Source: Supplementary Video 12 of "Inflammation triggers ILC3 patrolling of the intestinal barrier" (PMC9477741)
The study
The authors use intravital two-photon microscopy of the small intestine in anaesthetised mice to film group 3 innate lymphoid cells (ILC3s), and test how T cells, chemokines and bacterial signals affect their behaviour.

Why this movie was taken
Rag2−/− Rorc-GFP Il22-TdT mice lack their own T and B cells. Here they received T cells from Ccr9−/− donors (Ccr9 is the receptor for the chemokine CCL25), by intravenous transfer, with recipients analysed at day 14. It is compared with recipients of Ccr9+/+ T cells. The view is of villi in the terminal ileum. Green: Rorc-GFP, marking ILC3s in these mice. Red: Il22-TdT, reporting Il22 expression. No label for the transferred T cells is stated; blue-cyan tints and small pale dots are not explained. Single panel after a title card. Frames are 2D projections, typically of 40–60 µm of tissue in 7 µm Z-steps, typically every 60 s. The printed clock ends at 73:28 (probably min:s). Scale bar 50 µm.

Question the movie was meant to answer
How do villus ILC3s behave when the T cells present lack Ccr9?

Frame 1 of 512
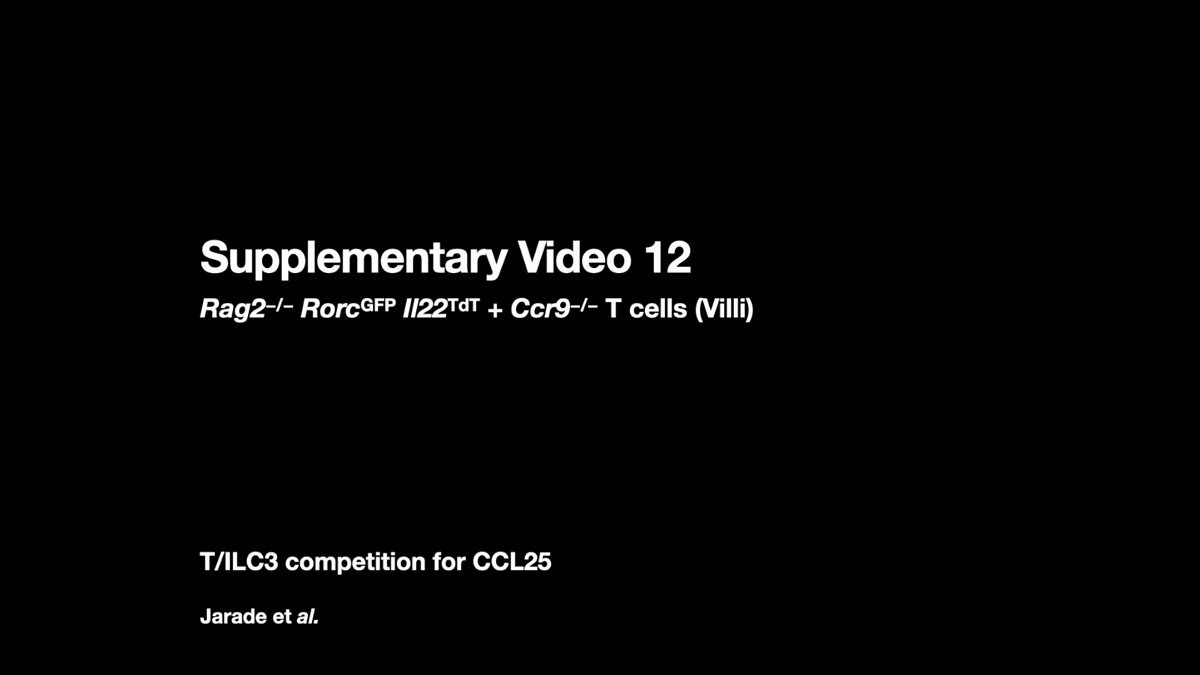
The system is the lamina propria of terminal ileal villi, the connective-tissue core beneath a single layer of epithelium, where group 3 innate lymphoid cells live among capillaries, a lacteal and stroma. ILC3s depend on the transcription factor RORγt, encoded by Rorc. When stimulated by IL-23 and IL-1β from myeloid cells, they release IL-22, which prompts epithelial cells to make antimicrobial proteins and repair the barrier. Small-intestinal epithelium secretes CCL25, which in other work draws CCR9-bearing lymphocytes into the gut and can guide them within it; its expression generally falls toward the ileum.

Because Rag2−/− hosts make no T or B cells of their own, Rorc-GFP marks the ILC3s, and Il22-TdT reports which cells have switched on Il22. The transferred T cells lack CCR9, so they can neither sense CCL25 nor remove it through that receptor. The title card names the idea, T/ILC3 competition for CCL25: if T cells normally use up the chemokine, CCR9-deficient ones should leave more for ILC3s, which might then keep moving. Fewer T cells reaching the villus could have a similar effect.

Only the title card is visible, so the cells' initial positions, motility and Il22 reporter state are still unknown.

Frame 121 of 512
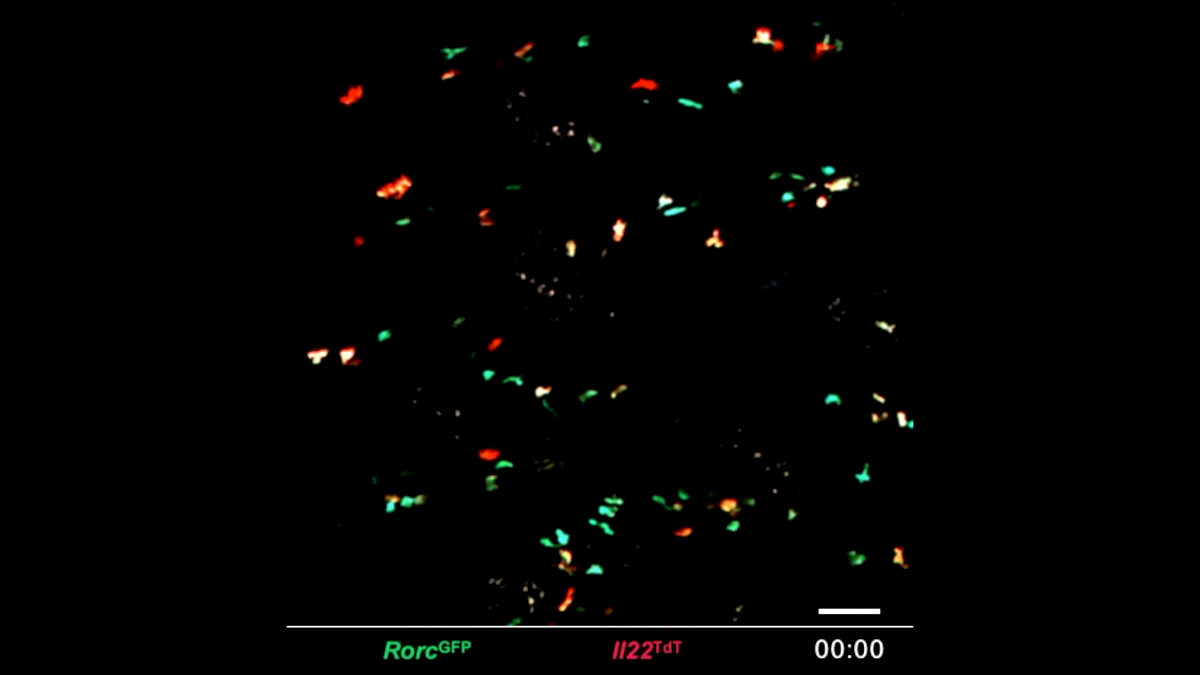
The villi hold many ILC3s at the start of recording, spread singly and in small groups through lamina propria whose outlines are unlabelled. They differ in Il22 history: many carry Rorc-GFP with little or no Il22-TdT, while others carry both. This suggests that local stimulation, or how recently each cell received it, varies over tens of micrometres. TdTomato proteins are generally long-lived, so the reporter may show past Il22 transcription rather than current IL-22 release.

Some cells show strong Il22-TdT with little detectable Rorc-GFP. They may be ILC3s with low Rorc, but autofluorescent myeloid cells are possible; transferred T cells would show the reporter only if their donors carried it, which is not stated.

Several ILC3s are rounded, and others are elongated or branched, roughly 10–20 µm long. Elongation could mean crawling or simply fitting between stromal fibres and vessels. This first time point cannot show which, so it does not yet test the CCL25 idea.

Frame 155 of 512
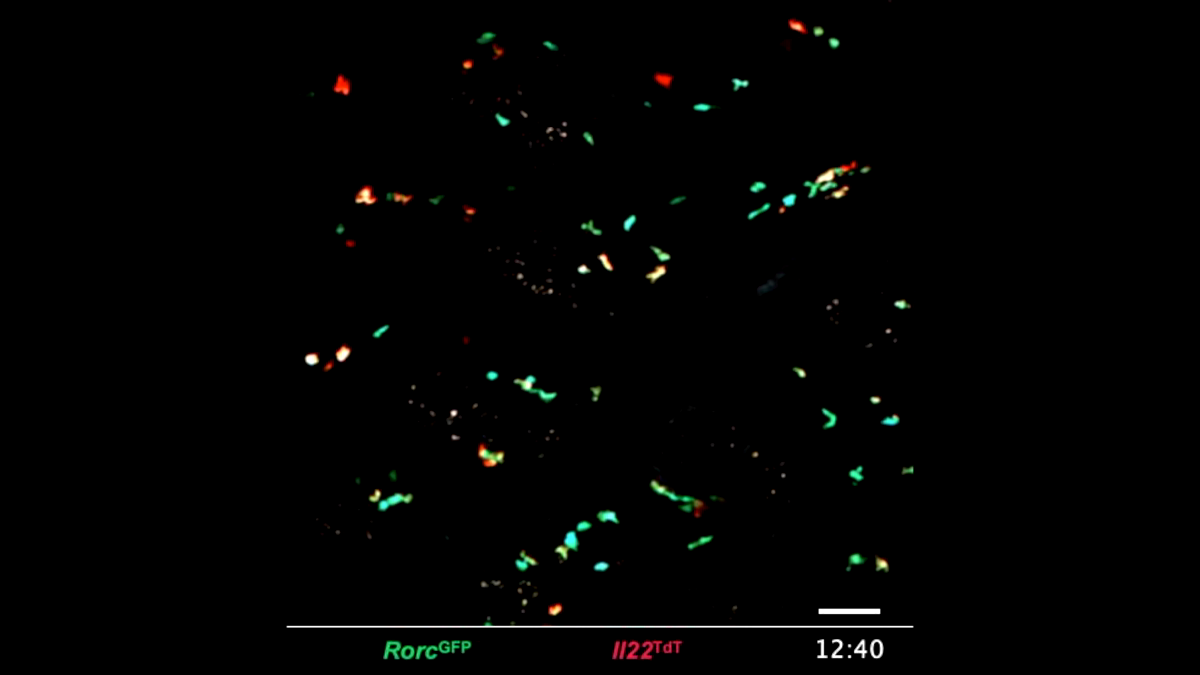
The villus ILC3s are actively patrolling: over nearly 13 minutes many crawl through the lamina propria and repeatedly change shape, while the stationary pale dots show that the tissue itself has barely drifted. One Il22-TdT-positive cell near the middle of the field travels about 55 µm, roughly 4 µm per minute, stretching to about 25 µm long midway and then compacting. This supports reading its elongation as crawling, probably amoeboid, actin-driven squeezing between stromal fibres and vessels.

Motility varies between neighbours. Two touching ILC3s separate, whereas nearby cells move only 15–30 µm, and several strongly Il22-TdT-positive, Rorc-GFP-low cells stay near their starting places while still changing shape. Il22 history alone does not decide it, since cells carrying both reporters also migrate.

The Il22-TdT signal meanwhile falls by about a quarter while Rorc-GFP holds steady and the pale dots keep their balance. Bleaching of TdTomato, or strongly labelled cells leaving the imaged depth, is likelier than Il22 shutdown, because the protein is generally long-lived.

The movement fits the idea that CCR9-deficient T cells leave CCL25 available to ILC3s, but other cues could drive it, and only the Ccr9+/+ comparison can test that.

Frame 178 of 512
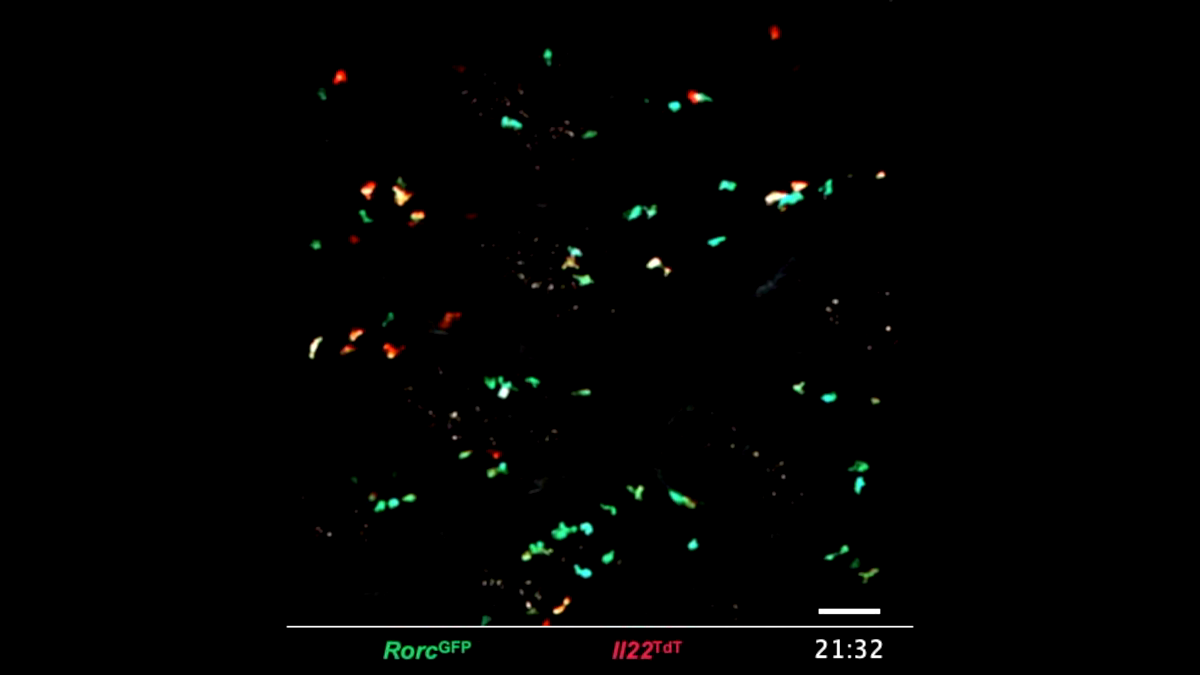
The ILC3s keep patrolling over these nearly 9 minutes, and contacts between them are often brief. In the upper villus tissue, a strongly Il22-TdT-positive cell advances about 25 µm, passes close to a Rorc-GFP cell moving the other way, then largely halts while a second Rorc-GFP cell reaches its edge. An Il22-high, Rorc-GFP-low cell can therefore migrate, so the earlier impression that such cells mostly stay put is only partly right. Pauses like this could reflect local adhesion or a cytokine-rich niche.

Another Rorc-GFP cell leaves the neighbourhood of a cluster and crawls about 40 µm, elongated along its path, whereas the double-reporter cells there stay close together while rearranging.

Two bright Il22-TdT cells appear in the left-hand villus tissue within minutes, while some ILC3s elsewhere vanish. TdTomato folds and matures too slowly for new Il22 transcription to explain this easily; cells probably migrated into or out of the imaged depth. Sustained motility remains compatible with available CCL25, but does not establish it.

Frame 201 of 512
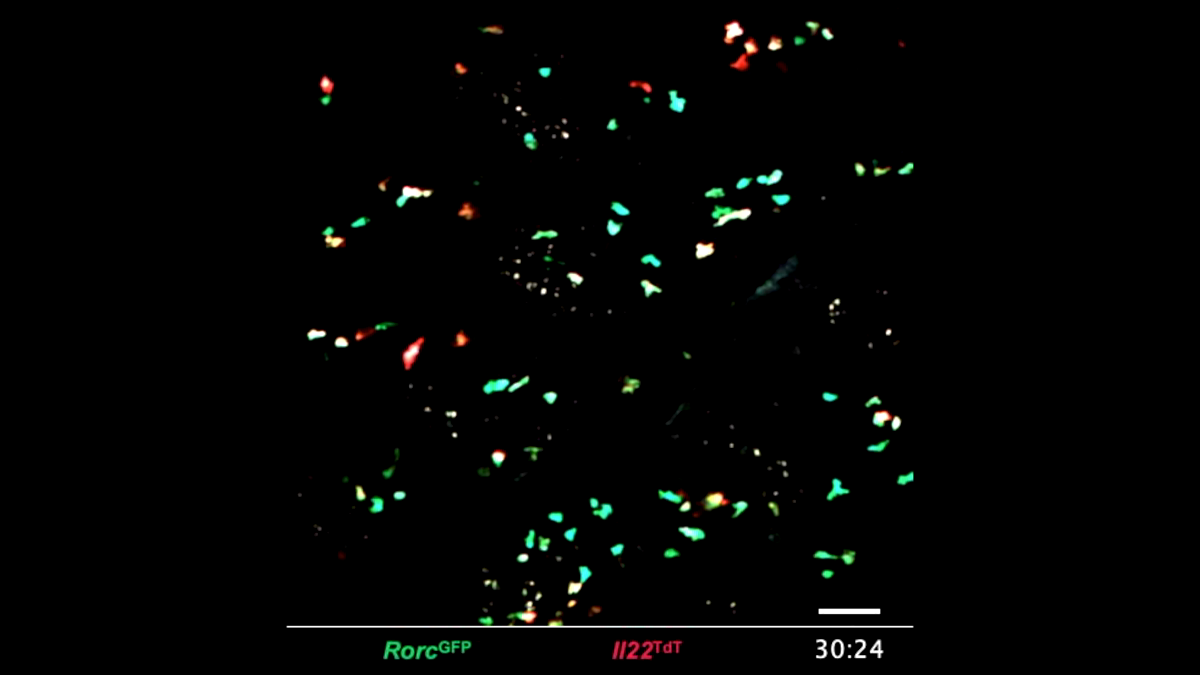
The ILC3s keep crawling and meeting, and some contacts now last for minutes. In the right-hand villus tissue, two Rorc-GFP cells about 25 µm apart close the gap by 24:04, stay in contact, rearranging, until 27:52, and stand apart again by 29:08. A double-reporter cell higher up likewise stays beside a Rorc-GFP neighbour as both change shape. Shared stroma or a common cue could hold them together; signalling between them is not shown. Nearby, an elongated Rorc-GFP cell moves steadily about 31–33 µm in 6 minutes, approaching a slower double-reporter cell.

Between 29:08 and 30:24 many ILC3s seem to appear at once, several strongly Il22-TdT-positive. Recruitment or Il22 induction is unlikely: both reporters, the stationary pale dots and the fibre-like streak all brighten together, and the cells no longer overlap their previous positions as they do at every other step. The recording was probably paused and restarted at a new depth or sensitivity, so the printed clock may hide a gap of some minutes, and single cells cannot be followed across it. Migration before the break still fits, without proving, CCL25 availability.

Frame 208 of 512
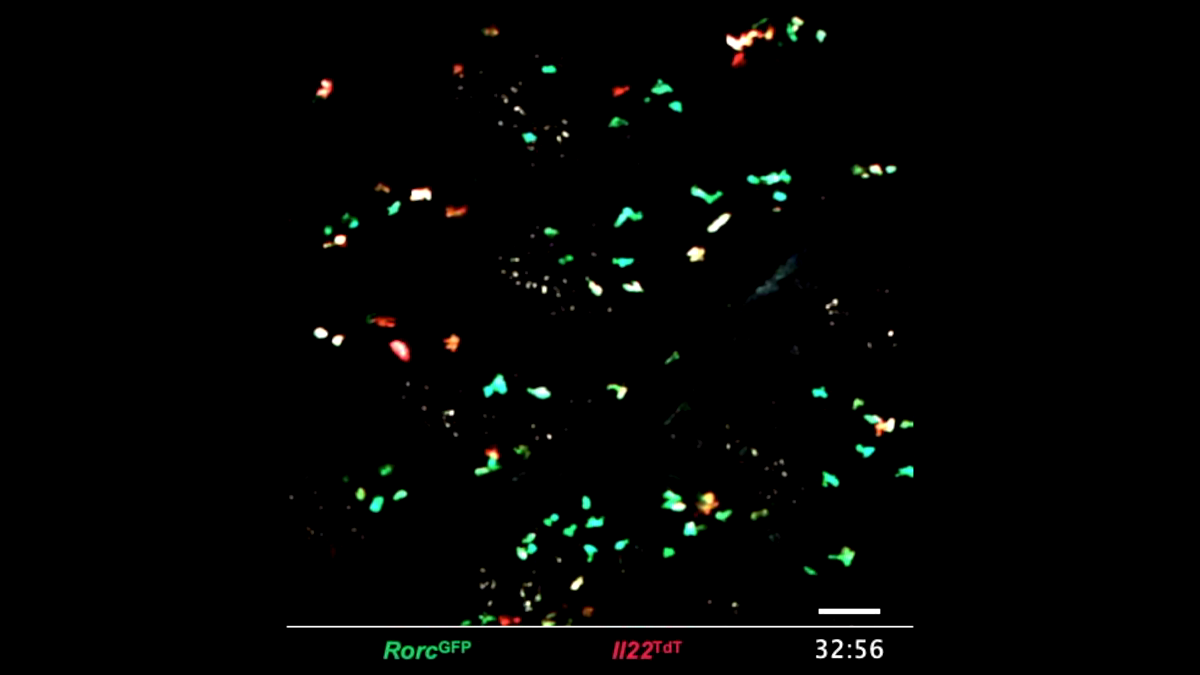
The ILC3s keep patrolling, and those sharing one piece of villus lamina propria take different directions. Beside the central patch of stationary dots, two double-reporter cells approach each other, their gap falling from about 61 to 46 to 31 µm, while a Rorc-GFP cell just above moves about 23 µm, near 9 µm per minute. These opposed paths rule out tissue drift. The convergence may reflect a shared local cue or chance meeting.

Another double-reporter cell stretches to about 33 µm, then shortens to about 20 µm as it parts from a Rorc-GFP neighbour, probably by pulling in its end. Its neighbour below elongates and compacts with little net movement, as if probing.

One apparent double-reporter cell now shows distinct Il22-TdT and Rorc-GFP parts beside an arriving Rorc-GFP cell, so some "double" cells may be two overlapping in depth. The larger visible population persists without further surge, consistent with an imaging change at 30:24.

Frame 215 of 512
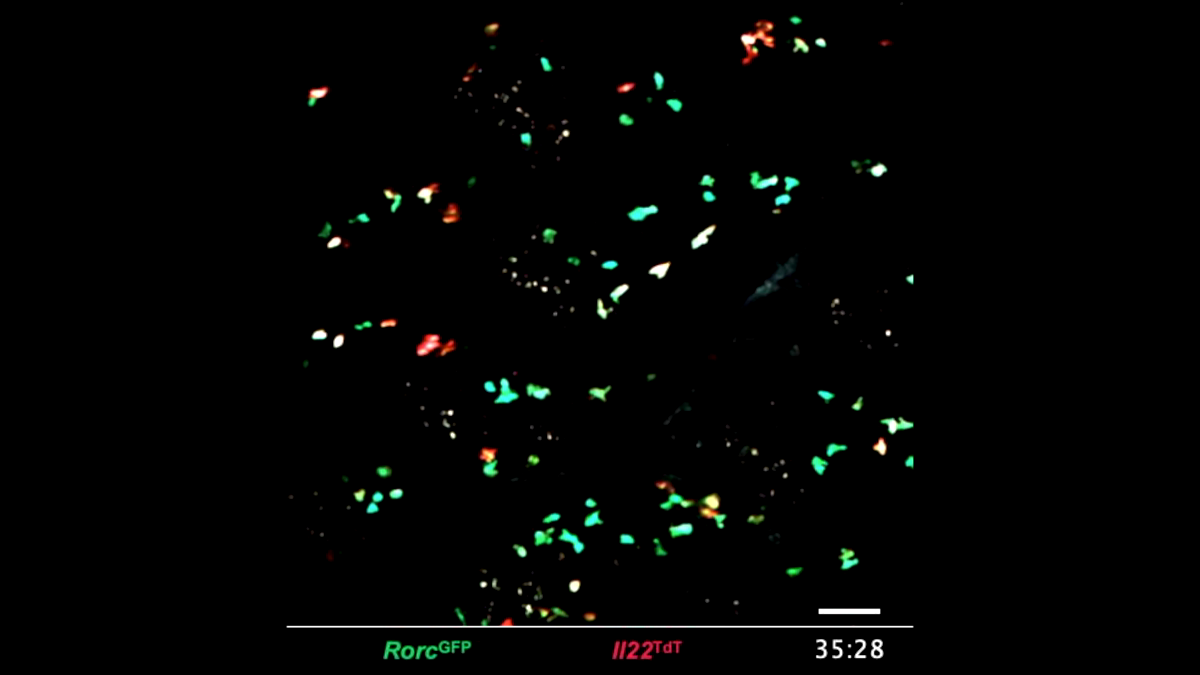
The villus ILC3s are in places moving along shared routes. Four bright double-reporter cells beside the central dot patch lie in a loose file. The upper two crawl toward the lower pair, the faster covering about 32 µm, roughly 12 µm per minute. The lower pair, which had been converging, come to within about 17–19 µm of each other, then stay close while changing shape. A shared path along stroma or a vessel, or a local chemoattractant, could align them; a Rorc-GFP neighbour shifting about 11 µm the opposite way argues against drift and against one uniform gradient.

In the left-hand tissue, a strongly Il22-TdT-positive, Rorc-GFP-low cell moves about 23 µm to meet a nearly stationary Il22-TdT cell, again showing that this class can migrate. Near the right edge, Il22-TdT-rich and Rorc-GFP-rich parts of one cluster separate, so at least two cells were there. Neither reporter changes consistently, and the motility still fits available CCL25 without proving it.

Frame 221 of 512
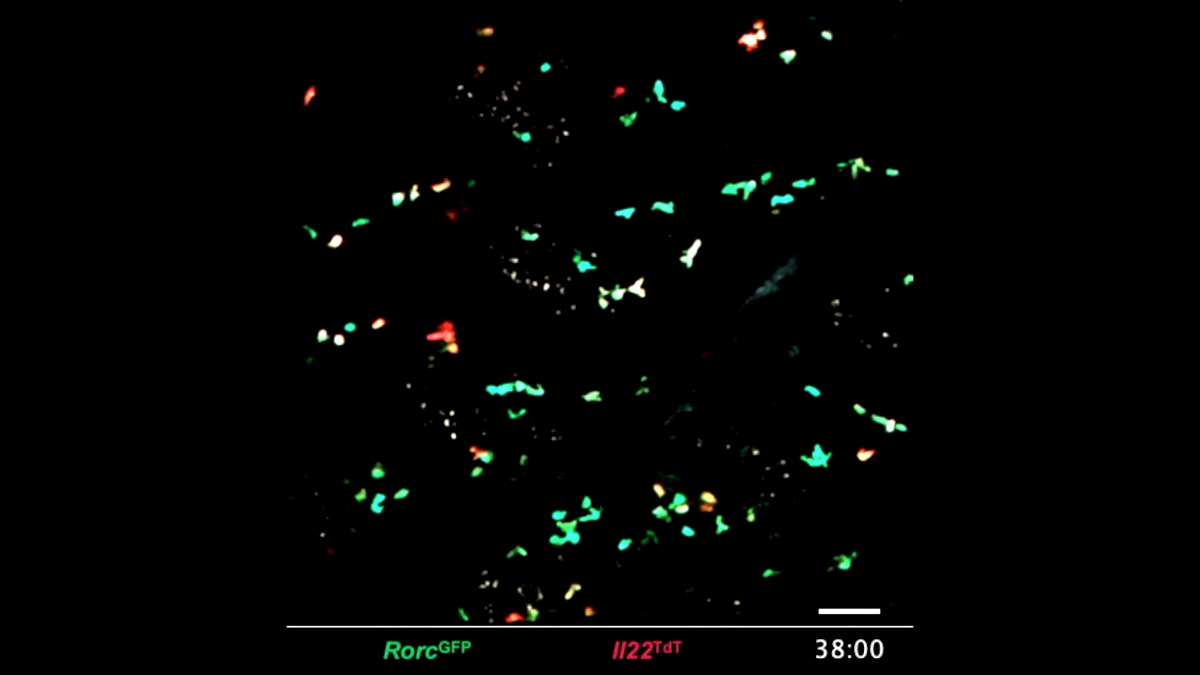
ILC3s are now gathering into a small contact group at the end of the shared route. The four double-reporter cells beside the central dot patch had formed a file. The second cell stretches to about 24 µm midway, then joins the nearly stationary lower pair, having covered about 24 µm at 9–10 µm per minute. It becomes shorter and forked on arrival, probably as steady forward protrusion gives way to probing, while the cell behind it follows by about 16 µm. A local attractant, adhesion or a physical bottleneck could collect them; signalling is not shown.

Gathering is not general. Just above, an elongated Rorc-GFP body resolves into two cells about 30 µm apart. Two separate cells stood here at 30:24 before their outlines merged, so these are touching neighbours parting, not a division. In the lower tissue, one Rorc-GFP body leaves a cluster whose remaining cells align end to end.

One Il22-TdT-high cell in the left-hand tissue dims while nearby cells stay bright, probably by leaving the imaged depth. Movement persists, still compatible with CCL25 availability.

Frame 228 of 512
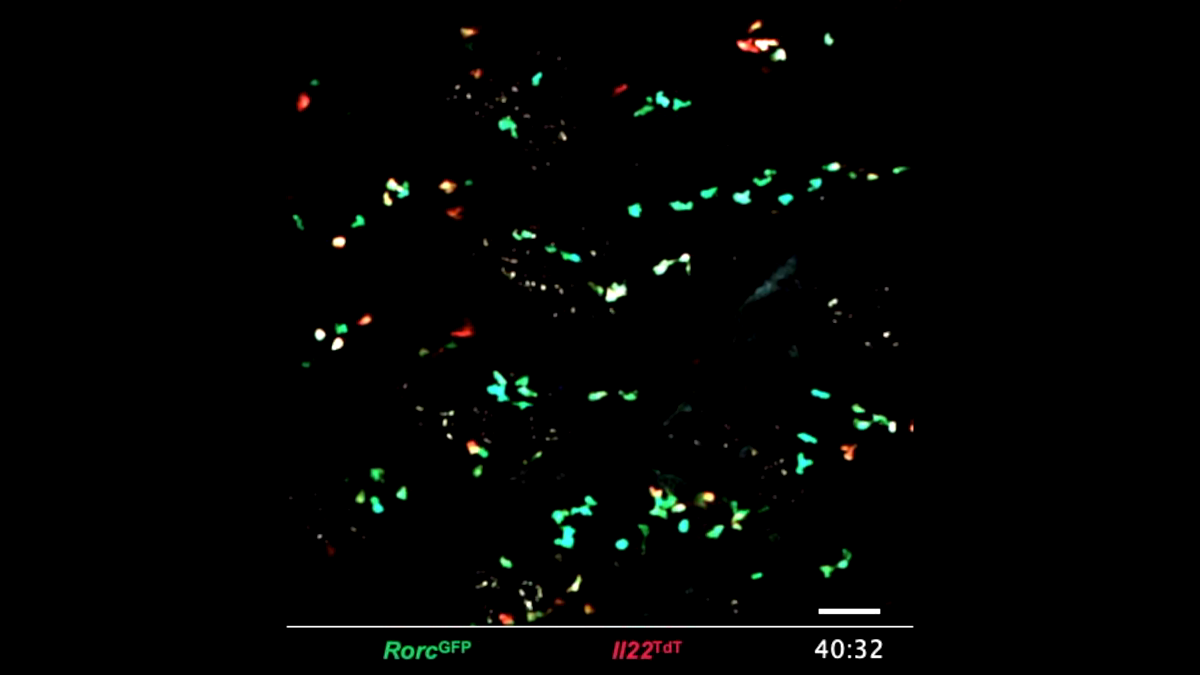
The ILC3 gathering beside the central dot patch tightens as contacts elsewhere form and break. Within 2.5 minutes, two touching double-reporter cells condense into one compact body, while a fainter partner stays at its edge. The follower bends, then becomes a 30 µm form with its bulky front toward the group and a thin neck behind. It is probably one cell squeezing through tight stroma, although two overlapping cells could look alike.

Upper right, one Rorc-GFP cell leaves a cluster and moves about 16 µm while another advances about 15 µm toward it, halving their gap to about 25 µm. Opposite travel in one file suggests a shared two-way track rather than a single gradient. The lower end-to-end line buckles into separate bodies, so that alignment was transient.

The Il22-TdT-high group left of centre shrinks to a slim cell, more likely through movement out of depth than reporter loss. Motility remains compatible with available CCL25, but does not prove it.

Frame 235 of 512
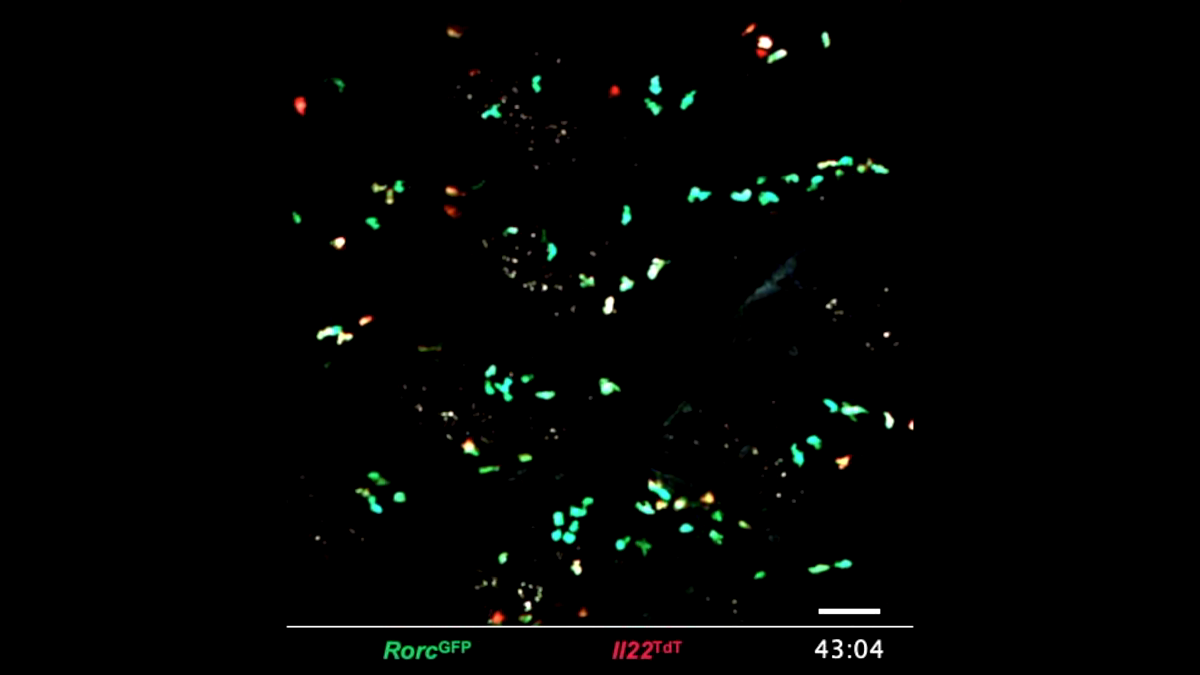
The ILC3 gathering beside the central dot patch is breaking up, so its tight packing was a brief contact rather than stable adhesion. The compact body lengthens by 41:48, then resolves into two cells about 22 µm apart by 43:04. One is richer in Il22-TdT and the other in Rorc-GFP, so cells with different Il22 histories had been in close contact or overlapping in depth. The follower shortens from 30 to about 24 µm while moving toward the group, supporting one cell pulling in its trailing end, though overlapping cells remain possible.

Contacts form at the same time elsewhere. The two converging Rorc-GFP cells upper right close their 25 µm gap and touch by 41:48; another pair in the lower central tissue does likewise. Below it, a dense group spreads into separate cells. This turnover suggests searching with brief stops, without showing signalling or its cue.

The slim Il22-TdT-high cell left of centre dims and disappears, probably by leaving the imaged depth.

